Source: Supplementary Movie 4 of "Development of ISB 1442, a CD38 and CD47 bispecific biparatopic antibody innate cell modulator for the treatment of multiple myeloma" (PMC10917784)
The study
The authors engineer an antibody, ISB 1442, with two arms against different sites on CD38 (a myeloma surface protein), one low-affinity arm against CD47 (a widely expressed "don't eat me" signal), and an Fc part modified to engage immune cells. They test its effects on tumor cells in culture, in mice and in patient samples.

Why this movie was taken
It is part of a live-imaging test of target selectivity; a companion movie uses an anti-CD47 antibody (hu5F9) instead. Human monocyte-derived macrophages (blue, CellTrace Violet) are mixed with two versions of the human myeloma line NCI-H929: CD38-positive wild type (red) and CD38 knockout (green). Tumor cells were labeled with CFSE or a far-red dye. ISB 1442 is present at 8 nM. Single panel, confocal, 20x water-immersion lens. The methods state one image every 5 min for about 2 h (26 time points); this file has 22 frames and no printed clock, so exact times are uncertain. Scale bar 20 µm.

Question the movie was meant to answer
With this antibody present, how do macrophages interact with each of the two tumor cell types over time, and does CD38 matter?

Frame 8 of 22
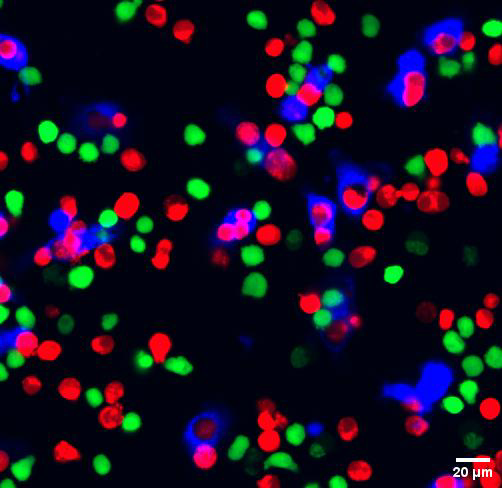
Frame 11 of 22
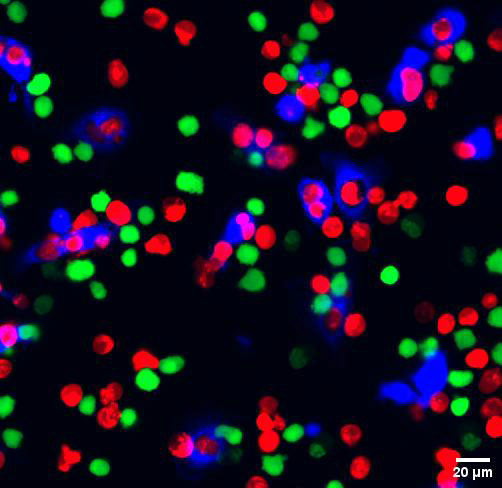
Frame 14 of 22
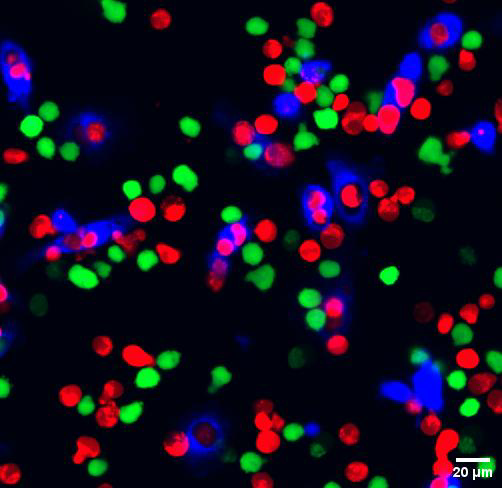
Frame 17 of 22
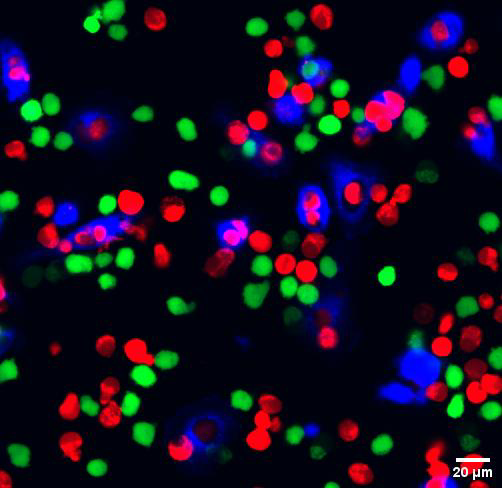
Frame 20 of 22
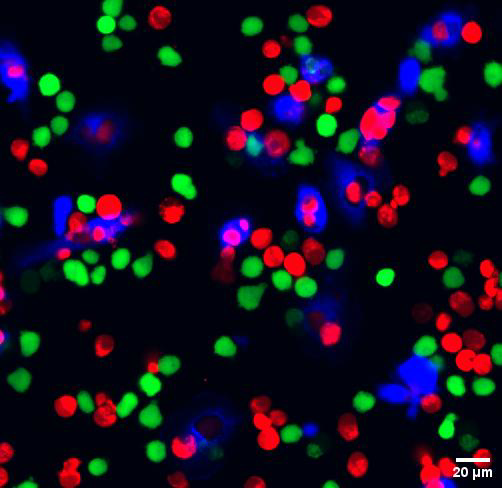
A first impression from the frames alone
Loose tumor cells of both genotypes move along a shared path past the upper-right macrophage, which keeps some CD38-positive cells and none of the knockouts. Seen: several wild-type cells (about frames 7-9, 11-16 and 18-22), a lobed knockout cell (12-22) and a dim knockout cell (about 15-22) travel in roughly the same direction, while nearby cells and the right-of-centre macrophages stay put. One wild-type cell parks below the upper-right macrophage at about frames 9-13 and is covered by its dye at frame 14. Another wild-type cell and the knockouts pass by. Inference: local flow or guided migration may supply prey, so this macrophage's large meal could partly reflect delivery rather than appetite. Capture per passing cell would then be a cleaner measure of selectivity than final counts.

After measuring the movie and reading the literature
Drifting tumor cells of both types pass macrophages
Loose tumor cells with and without CD38 tend to slide the same way past fixed macrophages, often moving together with close neighbours and perhaps carried by liquid, but liquid flow was not measured and too few cells pass this macrophage to say how choosy it is.

Myeloma cells rest loosely on the well bottom. The reader saw some travelling past one macrophage that kept CD38-positive cells only.

Two limits come first. Nothing in the movie reports fluid motion, so the carrier is untested. And about four close approaches of each genotype cannot establish selectivity at one macrophage (Fisher p=0.43 or 0.14).

The travel is partly confirmed. The early slide of the whole field has nearly stopped by frame 7 and was removed. All nine hand-followed movers (5 WT, 4 KO) then went up by 27-138 µm, while two reference cells moved 1-2 µm; these were chosen by eye. A tracking-free correlation finds an up-left bias in both genotypes and none in the macrophages, with shuffled, reversed and injected controls behaving as they should. The knockout bias is significant in four of four quadrants, the wild-type in one of four. Automatic tracks agree for knockouts (28 of 39 up, p=0.009) but not clearly for wild-type (17 of 27, p=0.25).

The cells do not follow a fixed path. Neighbours within 30 µm move alike in the same frame, across genotypes too, yet cells far apart barely do, and cells crossing the same place later share no direction. This suits patchy carriage or clumps moving together better than a steady stream. A similar bias appears in Movies 1 and 2 (2 of 3 other movies), including under control antibody, and is weak and inconsistent in Movie 3. Passive carriage remains the best account at about 0.6; active crawling is the main rival.

Delivery then capture is seen in one wild-type cell, which parks at frames 9-13, is ringed at frame 14 and enclosed afterwards. The macrophage reaches toward it and already held wild-type cells, so delivery does not explain the whole meal. Another wild-type cell came as close and left. One knockout arrived with the wild-type group and stayed beside the macrophage untaken, so 'the knockouts pass by' is too strong.

Across all macrophages, 107 of 518 touching wild-type object-frames were ringed against 8 of 204 knockout, while under anti-CD47 in Movie 3 it was 88 of 238 against 85 of 161. These are repeated views of the same cells; the last frame alone is not significant (7 of 33 versus 1 of 10). The direction matches Supp. Fig. 7. The paper's examined pages do not discuss drift or capture per contact.

Floating suspension cells are known, as is serial engulfment. What remains is a modest assay caution.

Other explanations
1. Active, unguided migration or crawling clumps, about 0.22. FOR: lobed shapes, unequal speeds, dim KO starting at about f15, and no persistent direction at a place (cosine 0.01). AGAINST: a shared net bias in both genotypes and in 2 of 3 other movies; 10-35 µm per 5 min seems fast for suspension-grown myeloma cells (established knowledge, untested here).

2. Cells stuck to each other and moved as a group, with the mover unknown, about 0.08. FOR: near-neighbour coherence only. AGAINST: the lone WT 'C' and dim KO travel far.

3. Guidance by the upper-right macrophage, about 0.04. FOR: several paths approach it. AGAINST: the KO bias is present in 4 of 4 quadrants; WT 'C' and the lobed KO pass and leave.

4. Towing by macrophage processes, about 0.03. FOR: the macrophage reaches toward WT 'A' at f13-15. AGAINST: most of the paths lie over 20 µm from visible blue.

5. Stage drift alone, about 0.03. AGAINST: removed; 2 reference cells move 1-2 µm; movers over 120 µm apart do not move together (cosine 0.045).

Identity swaps affect automatic tracks and the fastest hand steps (33-35 µm). The lobed KO and dim KO are distinctive and agree in direction.

For capture: CD38 preference is supported field-wide in Movie 4 (107 of 518 versus 8 of 204) and not seen in Movie 3 (88 of 238 versus 85 of 161), matching the paper. At this one macrophage chance is not excluded.

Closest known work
PMC6706139 (nearest for the motion; opened by passages). Same: suspension cells (Jurkat) float through the field during live confocal imaging unless held. Differs: no macrophages. Left as new: only that drifting prey of two genotypes meets macrophages in this assay.

PMC10917784 (source; opened by passages). Same: WT preferred over KO. Differs: population index, nothing on delivery.

PMC4622648 (opened by passages). Same: anti-CD38 antibody, single macrophages engulf several cells in succession (5 Daudi cells in about 15 min). Differs: no knockout competitor, no delivery measure in the passages read.

PMC11355451 (opened by passages). Same: stage drift between frames. Differs: whole-frame alignment only.

PMC8175083 (abstract only). Same: separates efficiency of starting engulfment. Differs: DNA-origami targets.

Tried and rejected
Automatic linking breaks and swaps in crowds; its WT result did not reach significance and is reported as evidence against. A steady well-scale stream was weakened by the pair test. Blue inside a cell was rejected as sole proof of engulfment, because a free KO cell reads 43-52 with no macrophage on it; blue rings were used. The ring census counts object-frames, not cells, does not remove debris or overlaps in depth, and is not a capture rate per encounter. Distances to the macrophage mask are approximate. Flow could not be measured.

